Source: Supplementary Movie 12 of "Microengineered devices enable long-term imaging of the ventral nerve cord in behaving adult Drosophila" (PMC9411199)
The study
The authors build implants, windows and stages for repeated two-photon imaging of the ventral nerve cord (VNC) in behaving adult Drosophila. The gut is left in place, so flies can be fed during imaging.

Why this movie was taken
It is the high-caffeine case of a feeding test (other flies got sucrose only or low caffeine). A starved, implanted, tethered female stands on an air-supported ball and is fed 40 mg/ml caffeine with sucrose and dye from a glass needle; the ball is lowered for feeding. Neurons throughout the nervous system express GCaMP6f (calcium sensor) and tdTomato (anatomical marker). Columns, left to right: before, during, right after, and 25 min after feeding (printed label; the legend says more than 25 min). Rows: side-view behaviour video; ΔF/F in colour, each column with its own colour bar; motion-corrected raw imaging (red presumably tdTomato, cyan presumably GCaMP6f). The oval is a coronal cross-section of the thoracic cervical connective, with axons ascending to and descending from the brain. Two-photon rate about 16 frames/s; playback speed and scale not given.

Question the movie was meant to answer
How do activity across the connective and the fly's behaviour compare between the four periods?

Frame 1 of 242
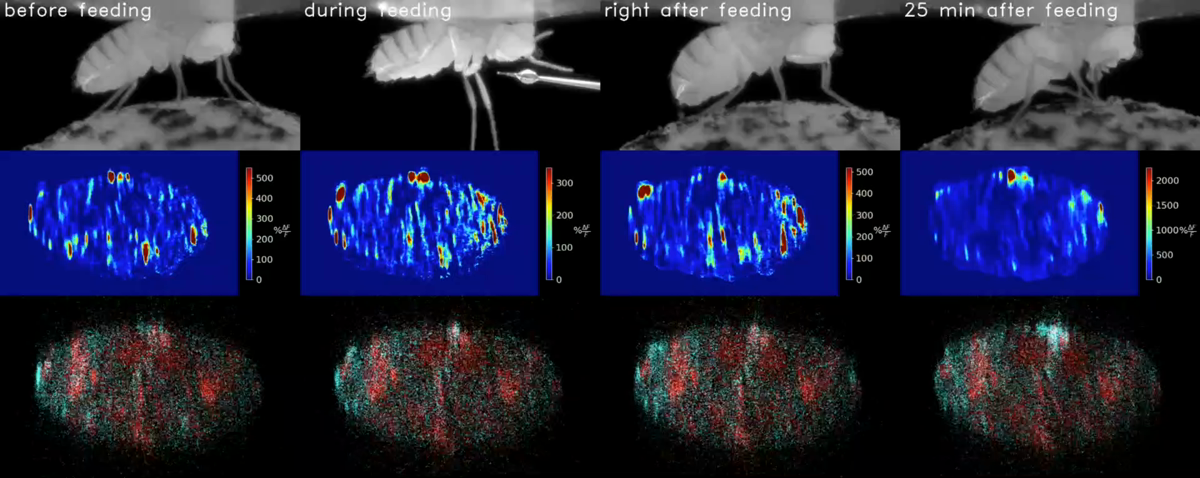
The cervical connective is the fly's main cable between brain and ventral nerve cord: descending axons carry commands to the leg, wing and abdominal circuits, and ascending axons report body state and movement back. Spikes open voltage-gated calcium channels, and GCaMP6f brightens as calcium enters the axons, while tdTomato marks the axons regardless of activity. Feeding sucrose with caffeine tests whether a drug absorbed through the intact gut alters this traffic. In other work caffeine blocks adenosine receptors, inhibits phosphodiesterases and, at high doses, releases stored calcium, so a rise in GCaMP need not mean more spiking alone.

Before feeding, the fly stands on the ball with scattered axon groups active, especially at the connective's margins. During feeding, her hind and middle legs hang free and a foreleg extends near the needle; right after, she stands again, with activity still patchy. At 25 minutes, her legs are gathered more tightly under the body, and an axon cluster at the midline edge (probably dorsal) exceeds about 2,000% ΔF/F, with strong raw GCaMP there too. The rest of that section looks quiet partly because its scale is about four times wider than before feeding. One instant cannot separate a passing burst from a lasting drug effect.

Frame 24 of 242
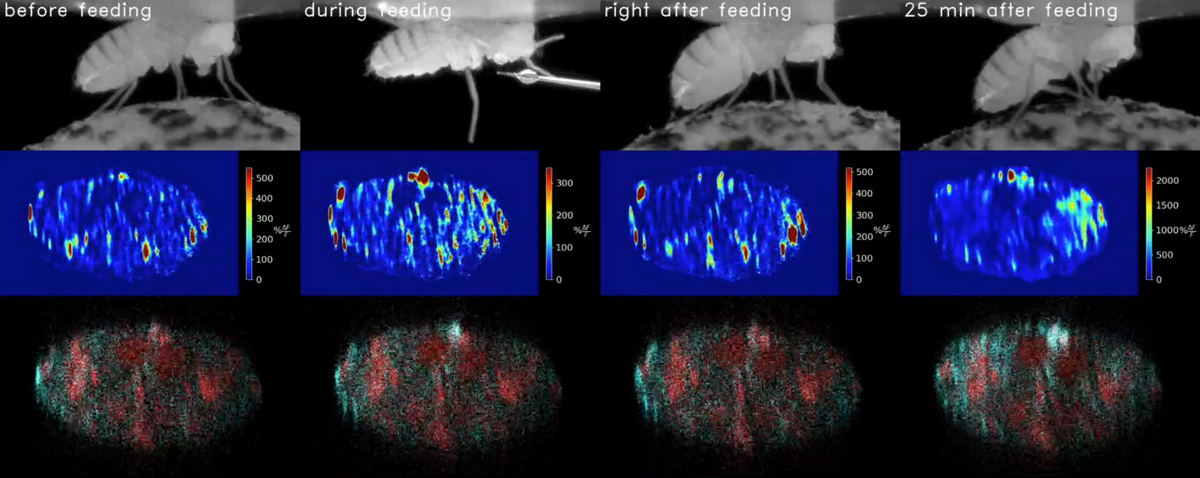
Twenty-five minutes after feeding, the fly is recruiting dorsolateral axons on both sides of the connective. On one flank, scattered streaks strengthen and merge until parts of the sector reach roughly 1,000% ΔF/F. On the opposite flank, raw GCaMP gains more, by over half, yet it looks quiet on the normalised map, probably because its baseline fluorescence is higher. The apparent one-sidedness is therefore largely a matter of normalisation. The midline-edge cluster stays active throughout. Her gathered stance hardly changes, so ordinary walking does not explain the rise. The build-up is progressive rather than a single flash, which fits recruitment of many axons or slow calcium accumulation. Caffeine could promote either, but these frames cannot tell them apart.

During feeding, the unsupported legs swing and a foreleg sweeps across the needle, while the midline-edge axons stay strongly active and then contract slightly. That activity may accompany leg movement or feeding. Right after feeding, the fly briefly lifts and replants a foreleg, and one outer-flank group brightens modestly around that moment. Before feeding, she stands nearly still and the same scattered axons persist with slight dimming.

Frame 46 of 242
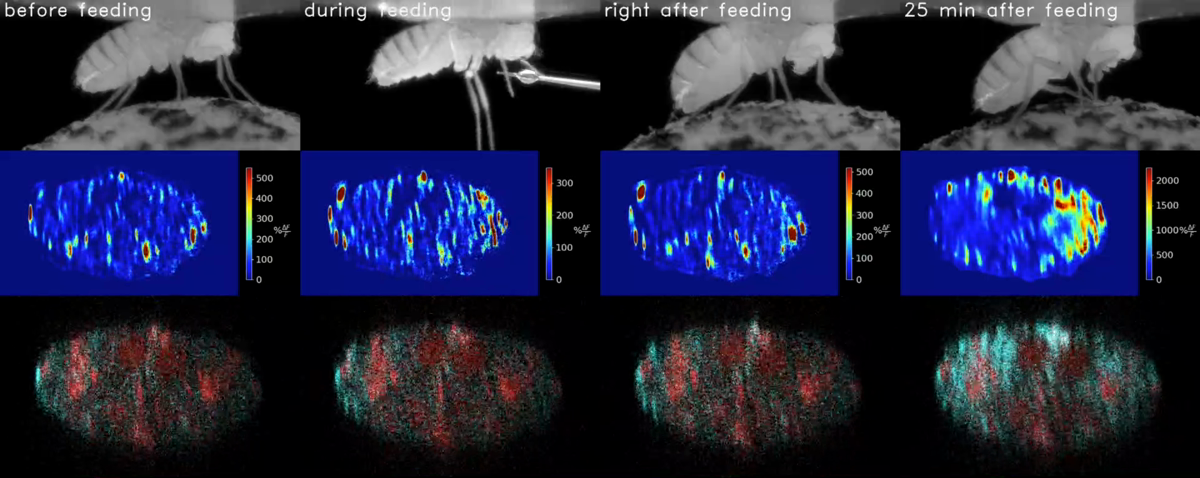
Twenty-five minutes after feeding, calcium keeps climbing in the dorsolateral axons of both halves, while the lower (probably ventral) axons have barely begun to respond. On one flank, separate streaks join into a band, and several axons pass about 2,000% ΔF/F. Raw GCaMP climbs even more strongly on the opposite side, so the one-sided map understates how widely axons are responding. Two large, round tdTomato-labelled profiles beside the midline, possibly giant-fibre axons, stay dark, so this is not a uniform brightening of the tissue. The fly barely moves throughout. A sustained climb without stepping suggests a shared internal drive, perhaps synchronous firing or caffeine-released calcium outpacing clearance, rather than locomotor traffic.

During feeding, the midline-edge axons fade further while the suspended legs keep swinging and the foreleg keeps rising and falling. This weakens the idea that leg movement alone drives that cluster. Before and right after feeding, the pattern is essentially unchanged.

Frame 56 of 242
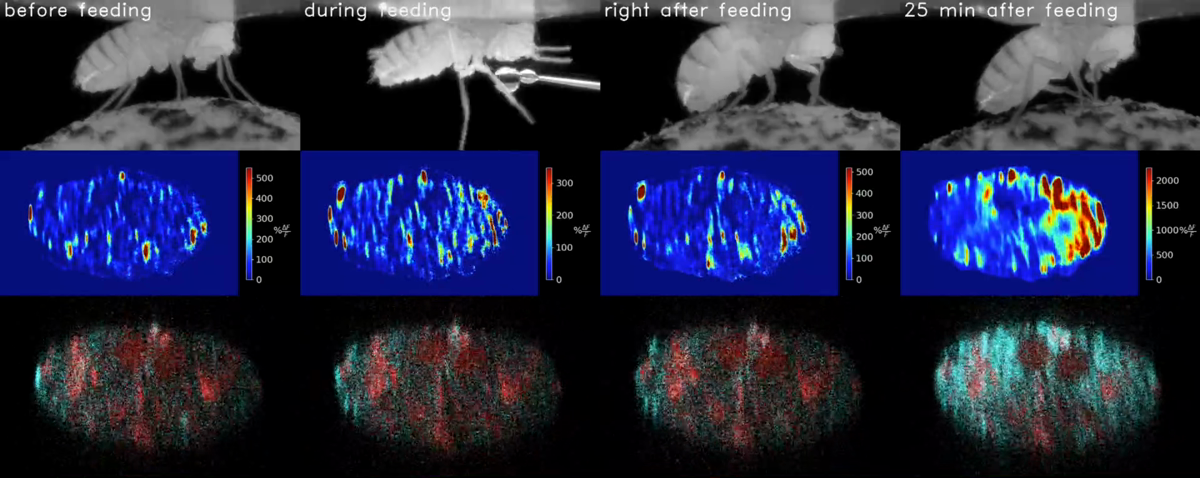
Twenty-five minutes after feeding, the calcium rise accelerates. Raw GCaMP across the section gains about 30% within this interval, and on one flank the area above about 2,000% ΔF/F grows about fourfold. On the opposite side, the upper-flank axons keep brightening in raw GCaMP, and the lower (probably ventral) axons begin to respond. The midline-edge cluster holds its brightness, and the giant-fibre-like profiles have only started to lift. Axon groups are thus on different time courses, which fits a wave of recruitment better than one uniform calcium release. As the rise steepens, her abdomen draws in by about 2% of body length while legs and head stay put. The surge may therefore reach abdominal motor circuits, without any stepping.

Right after feeding, she folds and shifts her legs and leans differently, and a few axons near the midline and on one flank brighten modestly. During feeding, the legs abruptly swing forward, with only a mild, scattered rise. These movements thus accompany far smaller, sparser signals than the late rise. Before feeding, nothing changes.

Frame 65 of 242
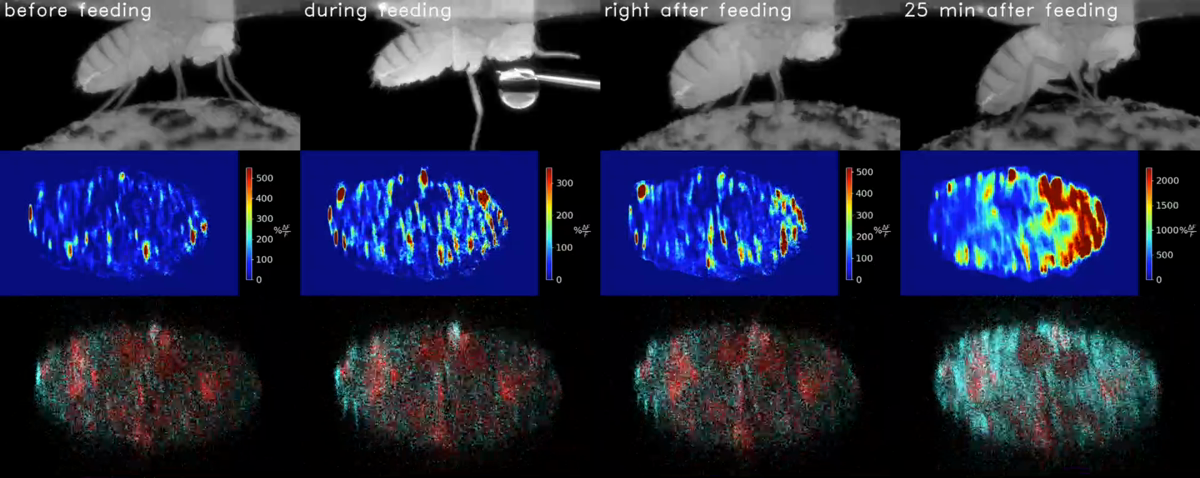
Right after feeding, the fly starts moving on the ball: she reaches a foreleg forward, plants it and draws it back beneath her while the ball turns, so she has probably taken a step or two. Axons along one flank strengthen and merge past about 500% ΔF/F, while midline groups stay active. This flank probably carries step-related commands or leg feedback, though recruitment began with the earlier postural shift.

Twenty-five minutes after feeding, calcium keeps rising, and the area above about 2,000% ΔF/F nearly doubles. The wave is becoming staggered: the upper axons on the opposite flank level off in raw GCaMP, the midline-edge cluster stops rising, and lower (probably ventral) axons are still loading. The giant-fibre-like profiles remain darker than their neighbours, but they have begun to fill, from roughly 160% to 430% ΔF/F in one and from 340% to 740% in the other. Her legs do not move.

During feeding, the legs keep kicking beside a larger hanging droplet, and the midline-edge axons brighten again along with scattered others. Their link to movement remains inconsistent. Before feeding, nothing changes.

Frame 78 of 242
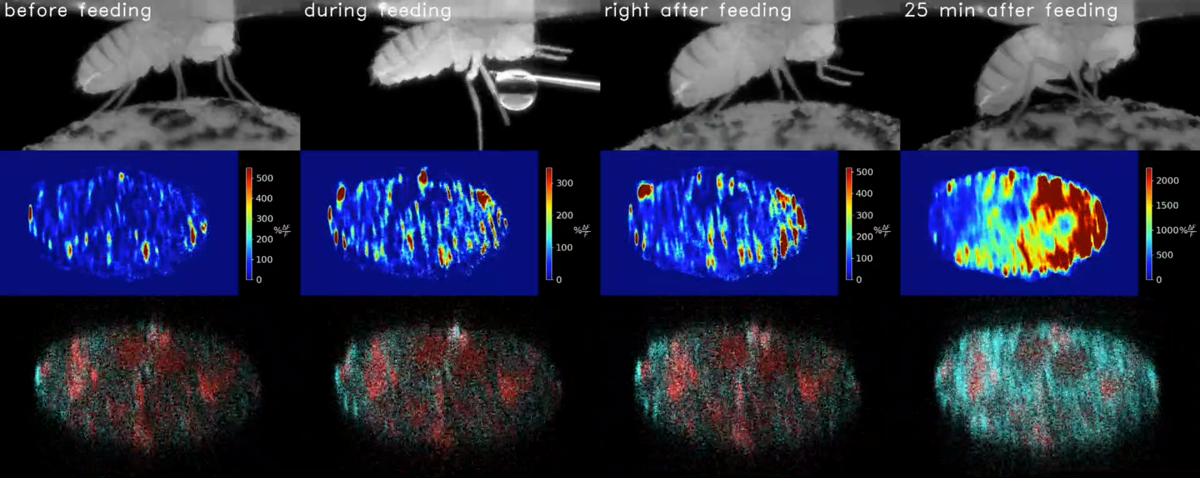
Twenty-five minutes after feeding, calcium now enters the axons that had lagged. Lower (probably ventral) axons load on both sides, reaching roughly 1,000-1,500% ΔF/F even in the half that looks quieter on the map, and raw GCaMP fills in across the section. The giant-fibre-like profiles more than double, to roughly 1,000% and 1,700%, although they still look darker than their neighbours in raw GCaMP and scattered light from those neighbours may contribute. The midline-edge cluster meanwhile dims by about a fifth, so an early group is fading while late ones load. Her legs stay gathered and still. This handover between groups fits a travelling recruitment, but sustained firing and impaired calcium clearance cannot be separated here.

Right after feeding, she repeatedly reaches out, plants and lifts her forelegs, ending with both off the ball. The flank axons stay strongly active throughout instead of flickering with each reach. They may therefore carry a sustained drive or movement state, though slow calcium decay and averaging in the activity map could blur step-by-step firing.

During feeding, the legs kick repeatedly with little lasting change in axonal activity. Before feeding, the connective stays nearly constant.

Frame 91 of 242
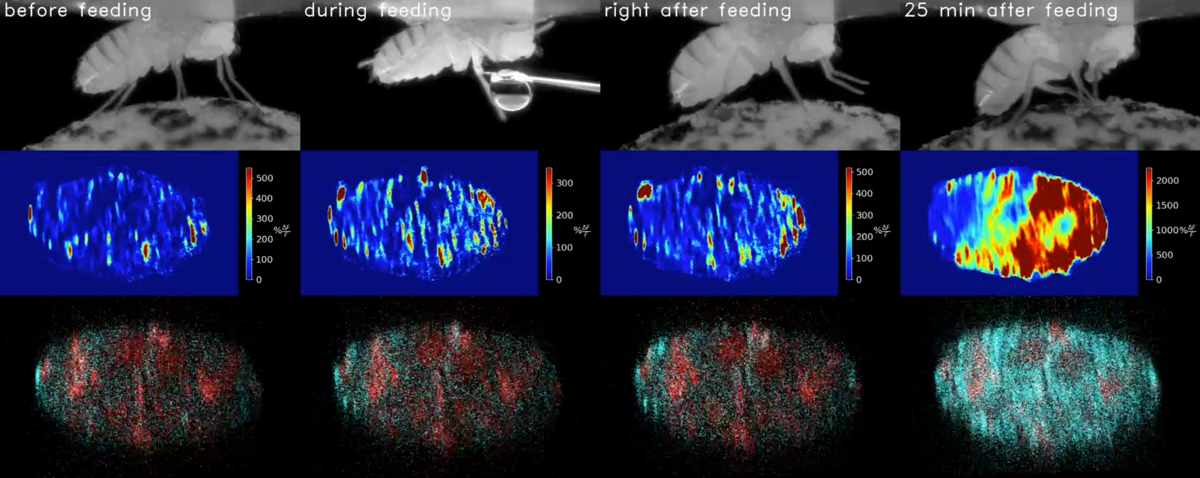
Twenty-five minutes after feeding, the connective still shows no sign of clearing its calcium. Along the far (probably ventral) edge, axons that were at 1,000-1,500% ΔF/F now pass about 2,000%, forming one high-calcium territory that curves around a less responsive inner pocket. That pocket coincides with a tdTomato-rich lateral tract, whose axons gain proportionally less GCaMP signal. The opposite half also climbs ventrally, while its upper, outer part stays low on the normalised map despite bright raw GCaMP, which again suggests a high baseline there. The giant-fibre-like profiles keep filling, to about 1,400% and 2,000%, and their dark outlines are fading into the surroundings. The midline-edge cluster has lost its earlier brightness. Her gathered legs do not move. Axon groups evidently keep their own thresholds or clearance rates within a shared rise.

Right after feeding, the flank axons fall back to fewer, smaller active spots even as the fly keeps planting and extending her forelegs. They therefore did not stay tied to reaching; a waning drive to step, with slow calcium decay, fits better.

During feeding, the suspended legs keep kicking with little lasting axonal change, and before feeding the connective stays steady.

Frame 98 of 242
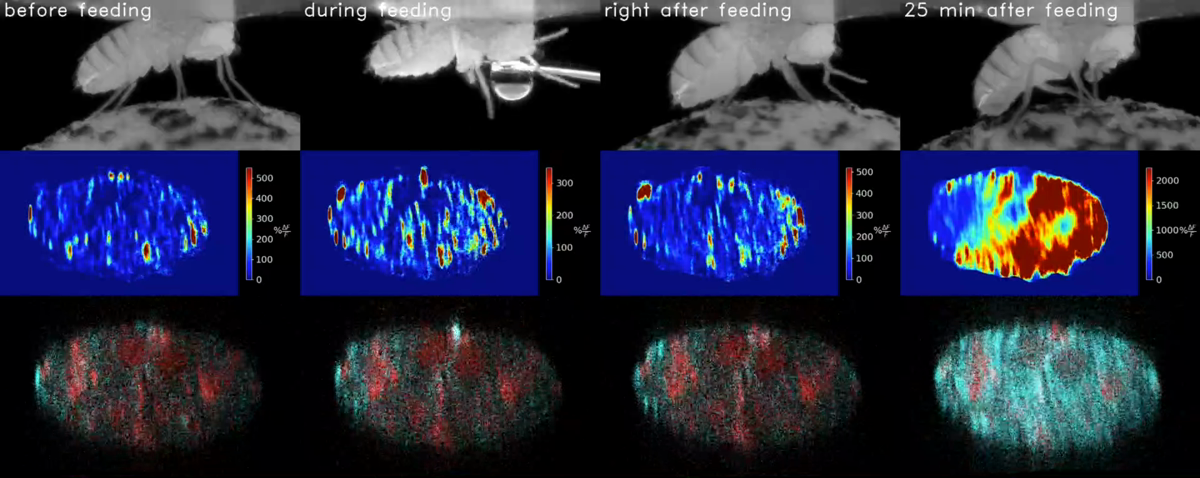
Twenty-five minutes after feeding, the calcium rise slows but still does not reverse. The ventral-edge axons consolidate: more of them pass about 2,000% ΔF/F, and the high-calcium territory edges a little further into the opposite half. The less responsive inner pocket persists. One giant-fibre-like profile has nearly blended into its surroundings in raw GCaMP, while the other is still a faint darker disc, so these axons are late to load rather than spared. The fly still stands gathered, with her legs motionless. A slowing climb could mean calcium entry and clearance are coming closer to balance, although saturation of the sensor or the colour scale would look similar.

During feeding, the midline-edge axons brighten again in raw GCaMP, and a patch of lateral axons rises modestly. Meanwhile a hanging leg swings down, folds back up, and other legs then reach forward past the needle. The midline brightening begins as these leg movements pick up, so their order cannot show which drives the other; a feeding-related or general arousal signal is also possible.

Before feeding, a few midline-edge axons brighten slightly without movement. Right after feeding, the flank axons stay subdued while her foreleg remains extended.

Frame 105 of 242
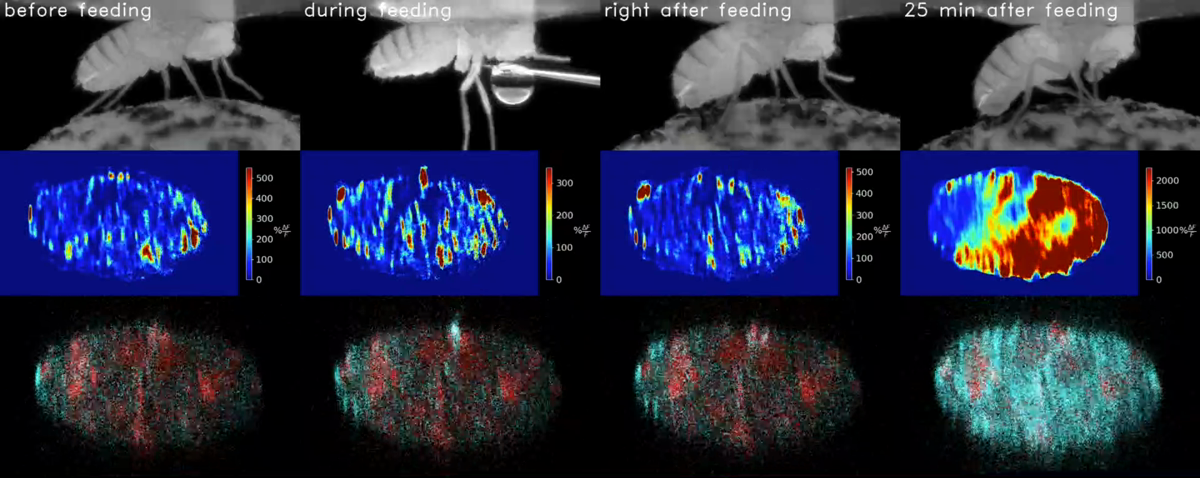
Twenty-five minutes after feeding, late axons are still joining the calcium rise. Ventral axons in the half that looked quieter and a streak beside the midline reach about 2,000% ΔF/F or more. The giant-fibre-like profiles fill further and barely stand out as darker in raw GCaMP, while the less responsive inner pocket persists. The fly's legs stay gathered and still, so strong calcium loading remains uncoupled from stepping.

Before feeding, she now shifts her legs, extending a foreleg forward, and axons along one flank strengthen, with raw GCaMP rising as the legs start to move. This small, local rise resembles the one at the onset of movement right after feeding, so these axons probably carry leg commands or feedback.

Right after feeding, she repositions her legs as the ball turns beneath her, probably stepping, yet the flank axons change only modestly. The waning stepping drive I proposed is therefore doubtful; these axons may signal movement onset or postural change more than each step.

During feeding, the reaching legs drop and hang while the midline-edge axons stay bright, again separating that cluster from leg position.

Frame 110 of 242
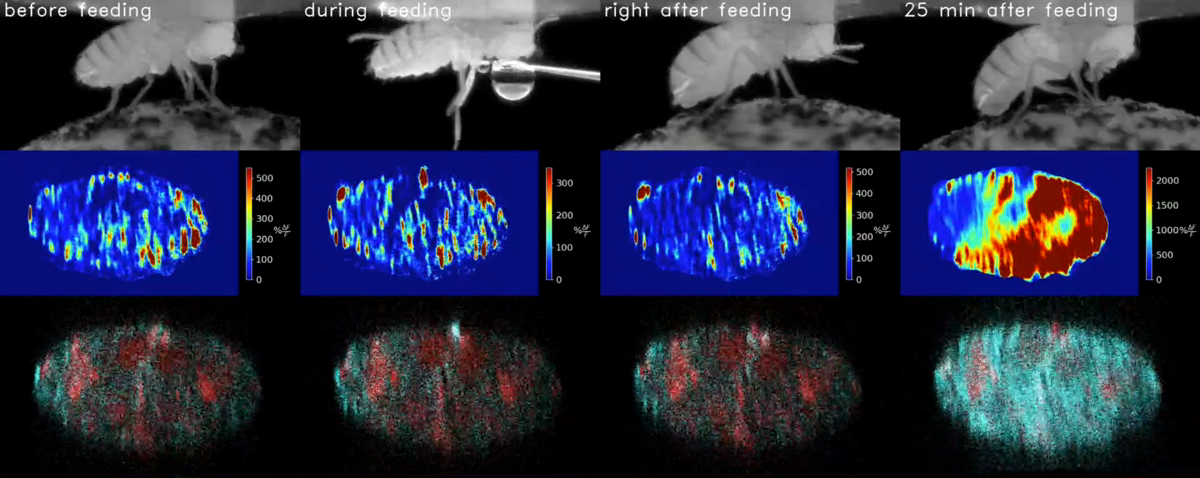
Before feeding, the fly has gone from shifting her legs to walking: her forelegs repeatedly swing forward and plant, the other legs change footing, and the ball turns beneath her. Flank axons grow steadily stronger through these steps. The active spots on the lower flank enlarge beyond about 500% ΔF/F, neighbours further up the flank join them, and smaller groups across the lower connective also rise. The growth probably reports a sustained walking drive or accumulating leg feedback; any flicker with single swings would be hidden by GCaMP6f's slow decay and by the averaging evident in the activity map. Because it keeps growing after the first step, my suggestion that these axons mark mainly movement onset is weakened.

Right after feeding, she mostly waves a foreleg off the ball while the corresponding flank axons dim slightly, so foreleg motion alone does not sustain this activity. During feeding, the legs kick and lift without lasting axonal change.

At 25 minutes, axonal calcium stays near its high plateau and her legs remain still. Walking before feeding recruits far fewer axons than this late state, in which she takes no steps.

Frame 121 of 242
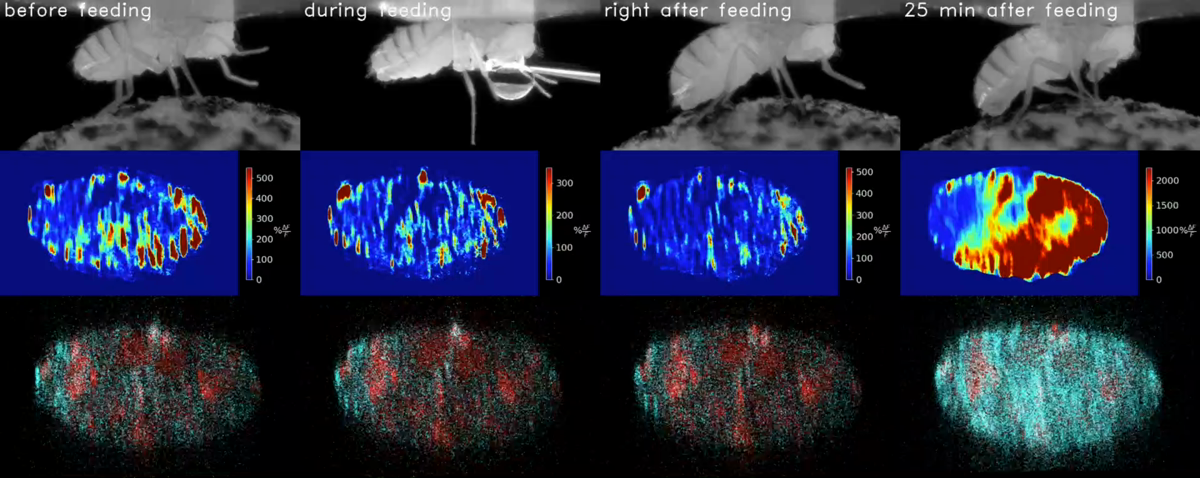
Before feeding, the walking fly holds an elevated drive through repeated steps and now recruits axons beyond the leading flank. Her forelegs swing out and plant several times, and a hind leg stretches back as the ball turns, while the flank axons stay above about 500% ΔF/F. Axons at the midline edge and a spot on the opposite upper flank also climb past this level. Walking probably engages descending commands and ascending leg feedback on both sides, and slow calcium decay blurs single steps.

During feeding, the midline-edge axons fade while the forelegs stretch past the droplet, even as lateral axons stay strong. They therefore differ in control from the lateral axons, and foreleg reaching is not enough to sustain them. Right after feeding, she lowers her raised foreleg and the connective quietens slightly.

Twenty-five minutes after feeding, axonal calcium holds its plateau in the motionless fly, with the inner pocket still spared. Entry and clearance may be near balance, though the clipped scale could hide further change.

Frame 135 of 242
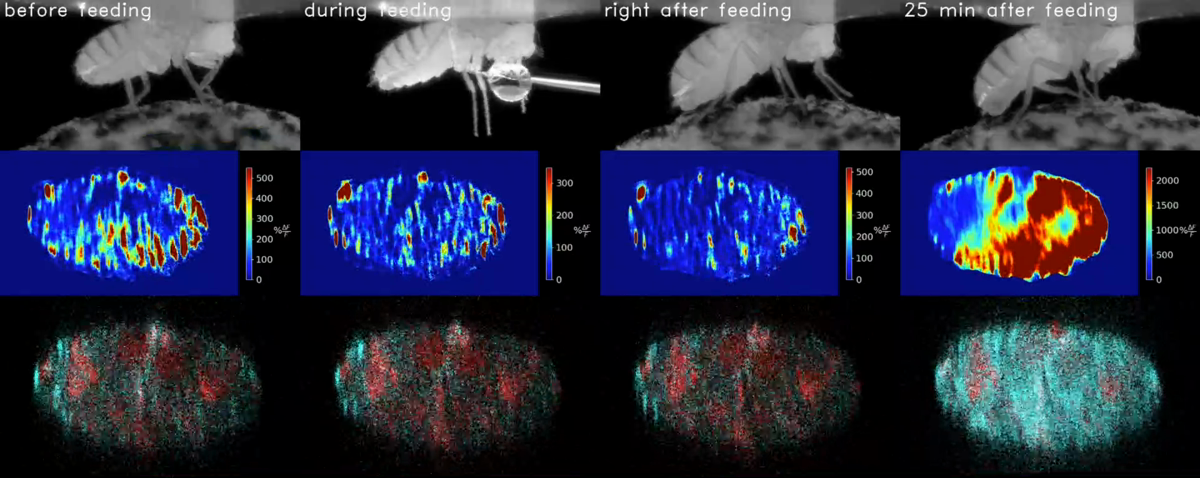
Before feeding, the walking fly holds her connective in a high, steady activity state while her legs run through several swing and stance phases. Forelegs reach, plant and sweep back under the body, and hind and middle legs change footing as the ball turns, yet the flank axons stay above about 500% ΔF/F and recruit few new neighbours. The growth seen earlier has levelled off on the flank, which fits a sustained walking drive with steady leg feedback, smoothed by GCaMP6f decay.

During feeding, the forelegs drop from the droplet and the legs hang beneath her. One upper lateral axon group shrinks as reaching stops and may thus carry some leg command or feedback, but an outer group on the same flank grows and the upper group on the opposite flank stays strong. Lateral axons therefore do not follow reaching as one population. Right after feeding, she waves the raised foreleg and then lowers it, with the flank axons still subdued.

At 25 minutes, the calcium load has reached its crest, and the first axons begin to lose it: the inner pocket falls by nearly a tenth and outer axons dim slightly, while the giant-fibre-like and ventral axons hold. She makes at most a small leg adjustment. Clearance is starting to overtake entry in some axons.

